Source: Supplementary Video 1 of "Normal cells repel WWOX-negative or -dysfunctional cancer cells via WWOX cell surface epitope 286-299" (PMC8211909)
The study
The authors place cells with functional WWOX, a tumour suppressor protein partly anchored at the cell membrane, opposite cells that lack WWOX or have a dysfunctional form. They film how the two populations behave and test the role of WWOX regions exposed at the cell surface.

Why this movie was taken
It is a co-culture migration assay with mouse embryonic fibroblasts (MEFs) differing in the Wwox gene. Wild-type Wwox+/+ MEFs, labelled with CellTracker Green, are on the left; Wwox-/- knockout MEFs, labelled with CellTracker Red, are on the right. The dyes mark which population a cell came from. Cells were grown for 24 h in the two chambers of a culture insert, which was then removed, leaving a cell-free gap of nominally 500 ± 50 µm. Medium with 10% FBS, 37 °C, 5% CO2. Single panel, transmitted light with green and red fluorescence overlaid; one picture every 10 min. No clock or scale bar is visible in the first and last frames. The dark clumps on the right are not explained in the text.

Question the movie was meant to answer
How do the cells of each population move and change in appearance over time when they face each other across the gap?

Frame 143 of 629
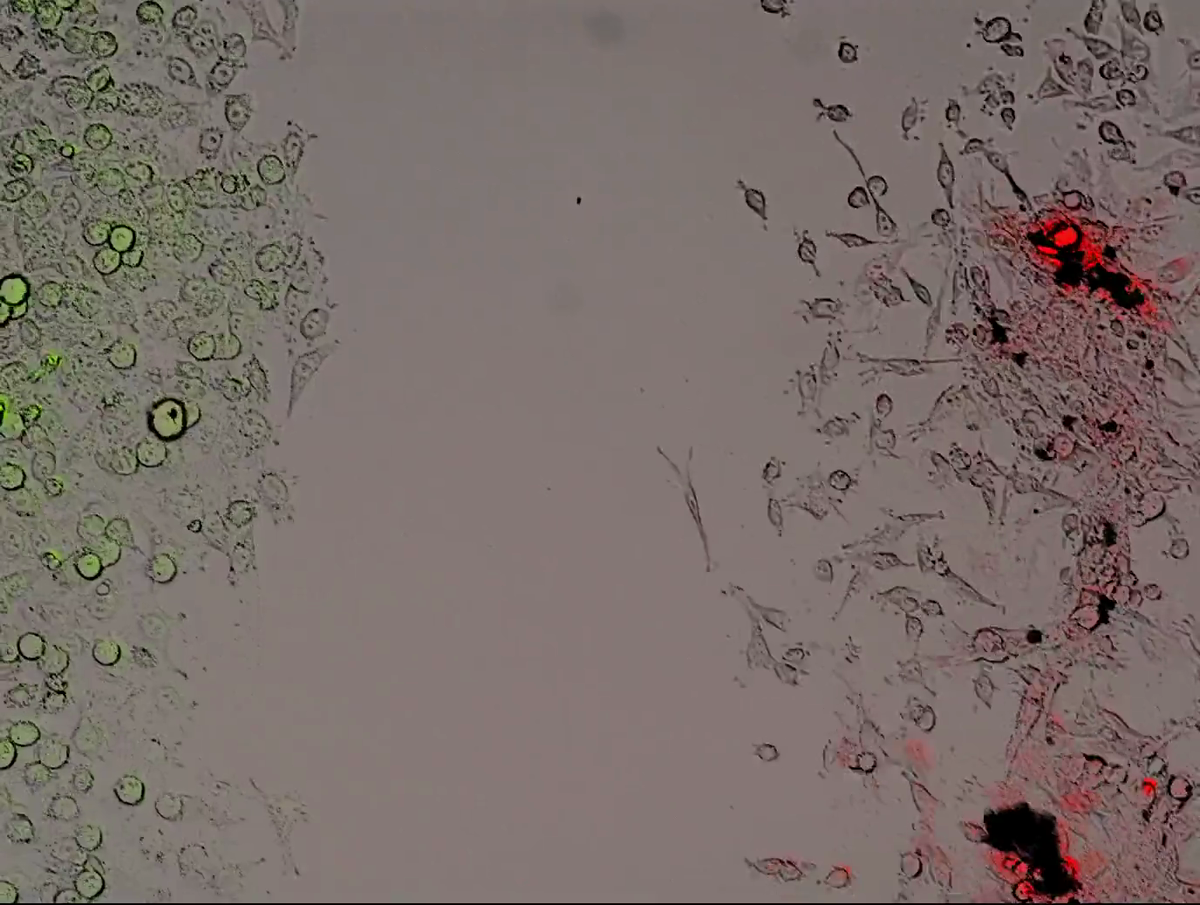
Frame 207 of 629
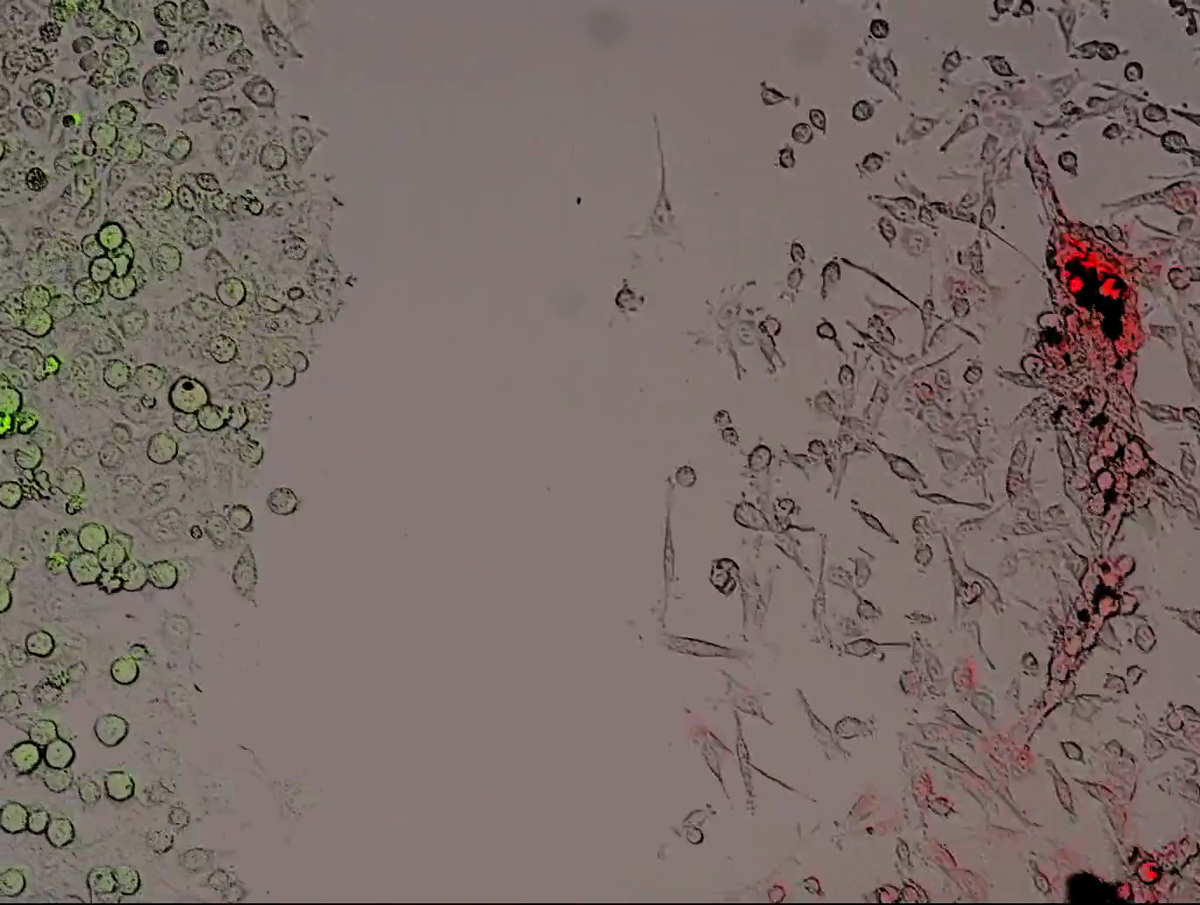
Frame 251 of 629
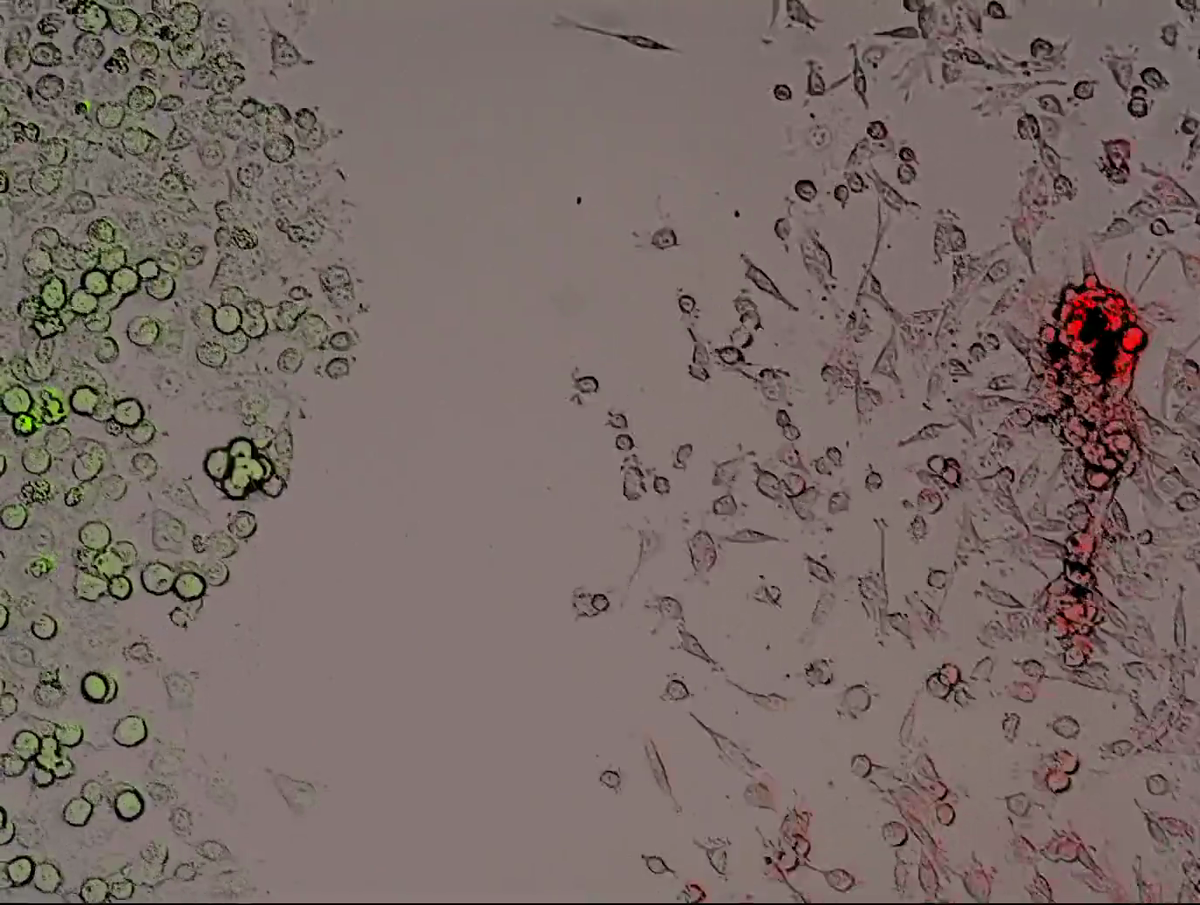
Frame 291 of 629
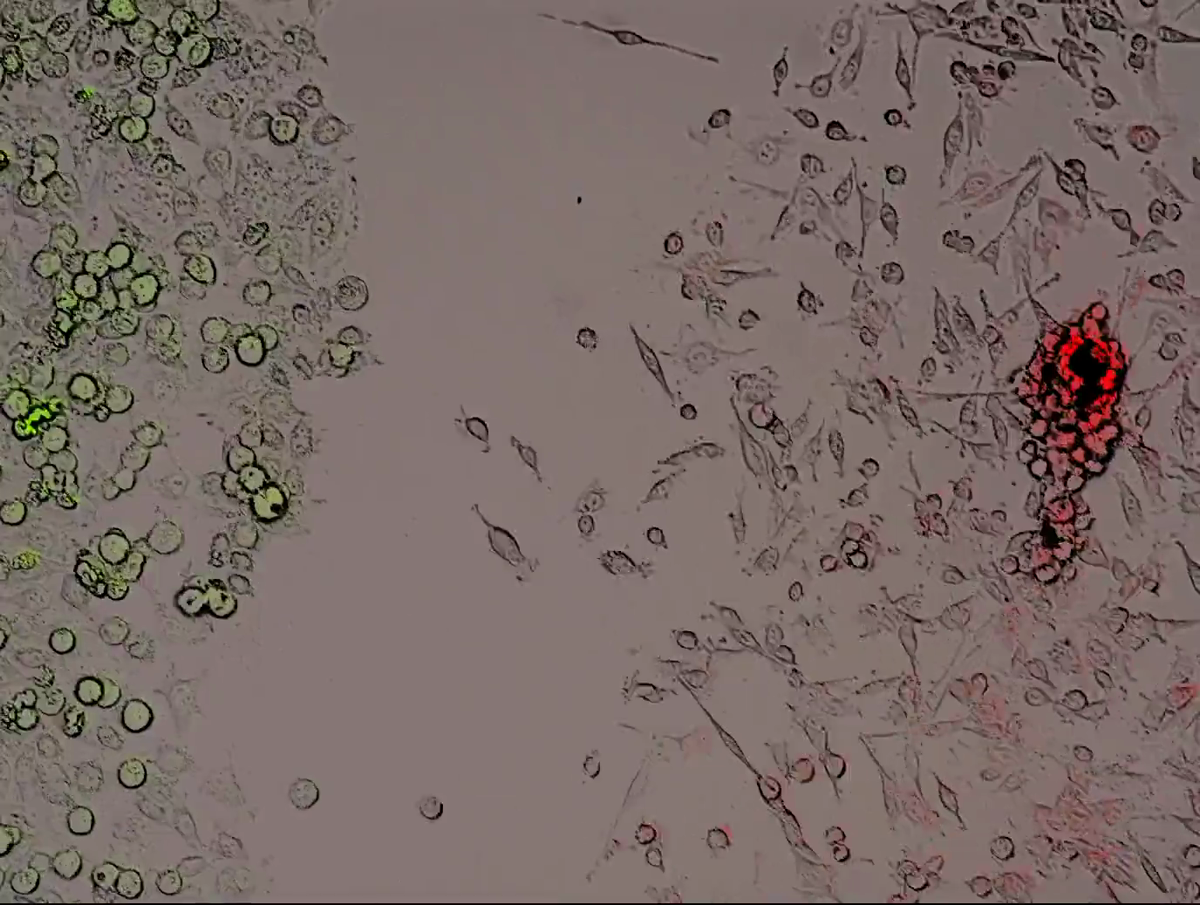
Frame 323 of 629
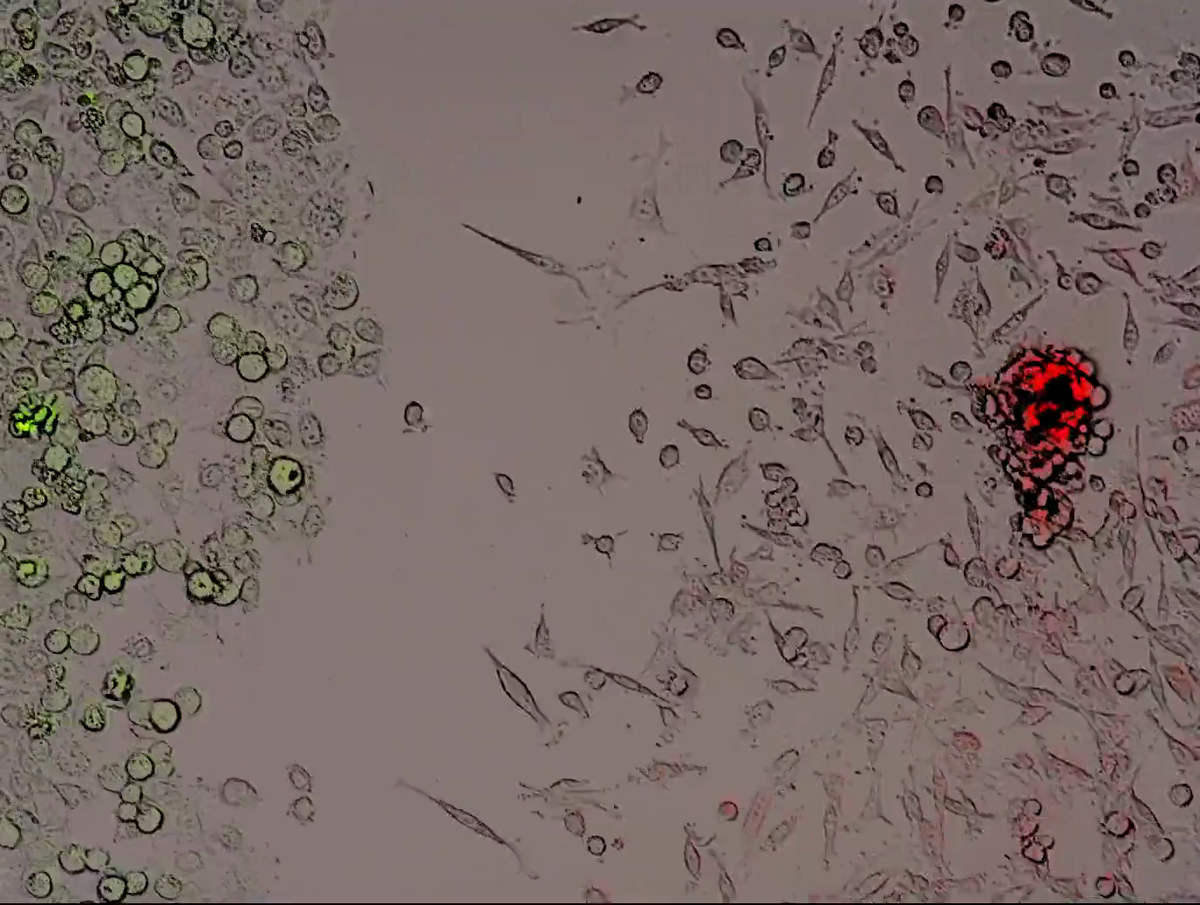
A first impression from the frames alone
The knockout layer retracts from its substrate like a dewetting film: layer, cord, teardrop, then ball. Frames: a broad Wwox-/- layer narrows (about 126-207), becomes a strand of round cells with tapered ends (207-233), shortens from its ends (251-340) and is a ball by about 376-399. Scattered dark particles end up inside it. Cells of the same genotype a few diameters away disperse singly at the same time. Knowledge: in other systems, cell layers dewet when contractile cell-cell tension exceeds substrate adhesion. Inference: one knockout population sits on both sides of that threshold, so cohesion is not simply lost without WWOX. Local density or the dark clumps may decide which way cells go.

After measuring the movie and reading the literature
A knockout cell sheet snaps into a ball
In one film of mouse fibroblasts lacking WWOX, one dense patch beside a clump drew itself into a cord, jumped free at one end and shortened into a ball, while neighbouring cells of the same genotype crawled away singly; the cause was not tested.

What cannot be tested comes first. Whether cell-cell tension drives this event, and whether WWOX matters, needs force or inhibitor data, a dense knockout layer without clumps, and wild-type cells with clumps. None was filmed. Everything below rests on one event in one field.

The event itself is real. Behind the knockout front, a dense layer narrows to a strip, becomes a cord of rounded cells, shortens to a teardrop and ends as a ball. The textured object goes from 518 by 123 pixels to 187 by 169, though it briefly lengthens again near frame 387. The wild-type side shows little vertical drift.

Dark particles caught in the layer show that it moves bodily. All three followed on the left margin travel 26 to 39 pixels inward between frames 131 and about 197, and the distance from the clump to one central particle falls from about 272 to 103 pixels after some 5.5 steady hours. The motion is not uniform: another particle keeps its distance from the clump over frames 159-219, the lower cord lengthens, and some particles drift early. No particle was followed on the right margin, and optical flow gave mixed values.

The first reader missed one step. By frame 231 a thin tail joins the cord to the dish. In the next picture the tip lies about 117 pixels nearer the clump, by eye. This fits a tensed band losing its anchor, but tail cells letting go and rounding up would look similar at ten-minute intervals. The cord then shortens steadily; an exponential relaxation fits no better than a straight line. I therefore keep contractile retraction, at about 0.55, and drop the strict liquid-film analogy.

The upper clump was already a mound of round, strongly dyed cells in the first picture, so the sheet condensed onto it. Clump, density, dye load and debris are confounded. Delayed peeling and sick cells remain possible. Zero of four other migration movies show the event in sampled frames, but none has these cells or clumps.

The source paper, as far as I read it, describes only single-cell retreat of knockout cells and death of wild-type cells; several figures unrelated by caption, and Supplementary Fig. 7, were not opened. The nearest known result is retraction of rat embryonic fibroblast monolayers into aggregates on soft surfaces; mouse fibroblast sheets also peel and contract. What remains new is a single example of both behaviours side by side in knockout cells.

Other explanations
1) Clump or high local density is what makes the patch condense (about 0.5; compatible with the main account). For: both clumps present at frame 1, the ball contains the upper one, clump-poor cells above disperse. Against: nothing measured; no control exists.
2) Delayed peeling after insert removal or from over-confluence (about 0.2). For: over-confluent 3T3 sheets peel and contract. Against: core-P3 steady for about 5.5 h; no free flap seen. Immediate peeling is unlikely, delayed peeling is not excluded.
3) Dye load, phototoxicity or dying cells rounding and letting go (about 0.2). For: the condensing material is reddest and its cells round. Against: the ball persists about 9.5 h (399-627) and red cells seem to spread from its base at 375-399; no viability dye.
4) Tail cells at 231-235 simply detached and rounded up, without a tensed cord (about 0.3 for the jump alone). For: the tip reappears as a compact red knob. Against: thin straight tail beforehand; one 10-min step cannot separate the two.
5) Edge erosion by departing single cells as sole cause (about 0.05). Against: inward particle motion. It contributes.
6) Stage drift or splice (below 0.02). Against: checks.
7) Repulsion by wild-type cells (about 0.05). For: particles at the left margin move away from the wild-type side. Against: starts while the gap is wide, and nearer knockout cells advance.

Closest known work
Nearest: PMC8478414 (opened, passages). Rat embryonic fibroblast monolayers retract and aggregate on soft substrates, likened there to active dewetting of MDA-MB-231 with inducible E-cadherin (Perez-Gonzalez 2019, not opened). Same: embryonic fibroblast layer retracting into an aggregate. Differs: soft patterned substrate, no clump, no WWOX. Left as new: only the single-field example of a Wwox-/- patch condensing through a cord beside singly dispersing cells.
PMC13274700 (opened, passages): over-confluent NIH-3T3 sheets peel and contract. Differs: whole-sheet peel from PDMS.
PMC8786814 (opened, passages): theory in which a monolayer spreads or retracts with size and contractility/traction ratio. Differs: theory only.
PMC6529460 (opened, passages): same group; Wwox-/- MEFs have loose contacts and move individually. Differs: no condensation in passages found.
PMC9617469, PMC4523177 (not opened, abstracts): actomyosin-driven mesenchymal condensation.

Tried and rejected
Exponential relaxation: favoured over 223-347 but this came from the jump and the plateau; no advantage over 239-307. Red-only cord length too noisy. Optical-flow profiles small and mixed, neither for nor clearly against convergence. Right-side phase correlation is dominated by the condensation. P5 lost; P6 and P9 merge; P4 uncertain late. Other movies viewed as sampled frames only, with no convergence measurement. Corrections to my first draft: post-ball time is about 9.5 h, not 15 h; contraction 'from both sides' withdrawn; the quiet start narrowed to core-P3.

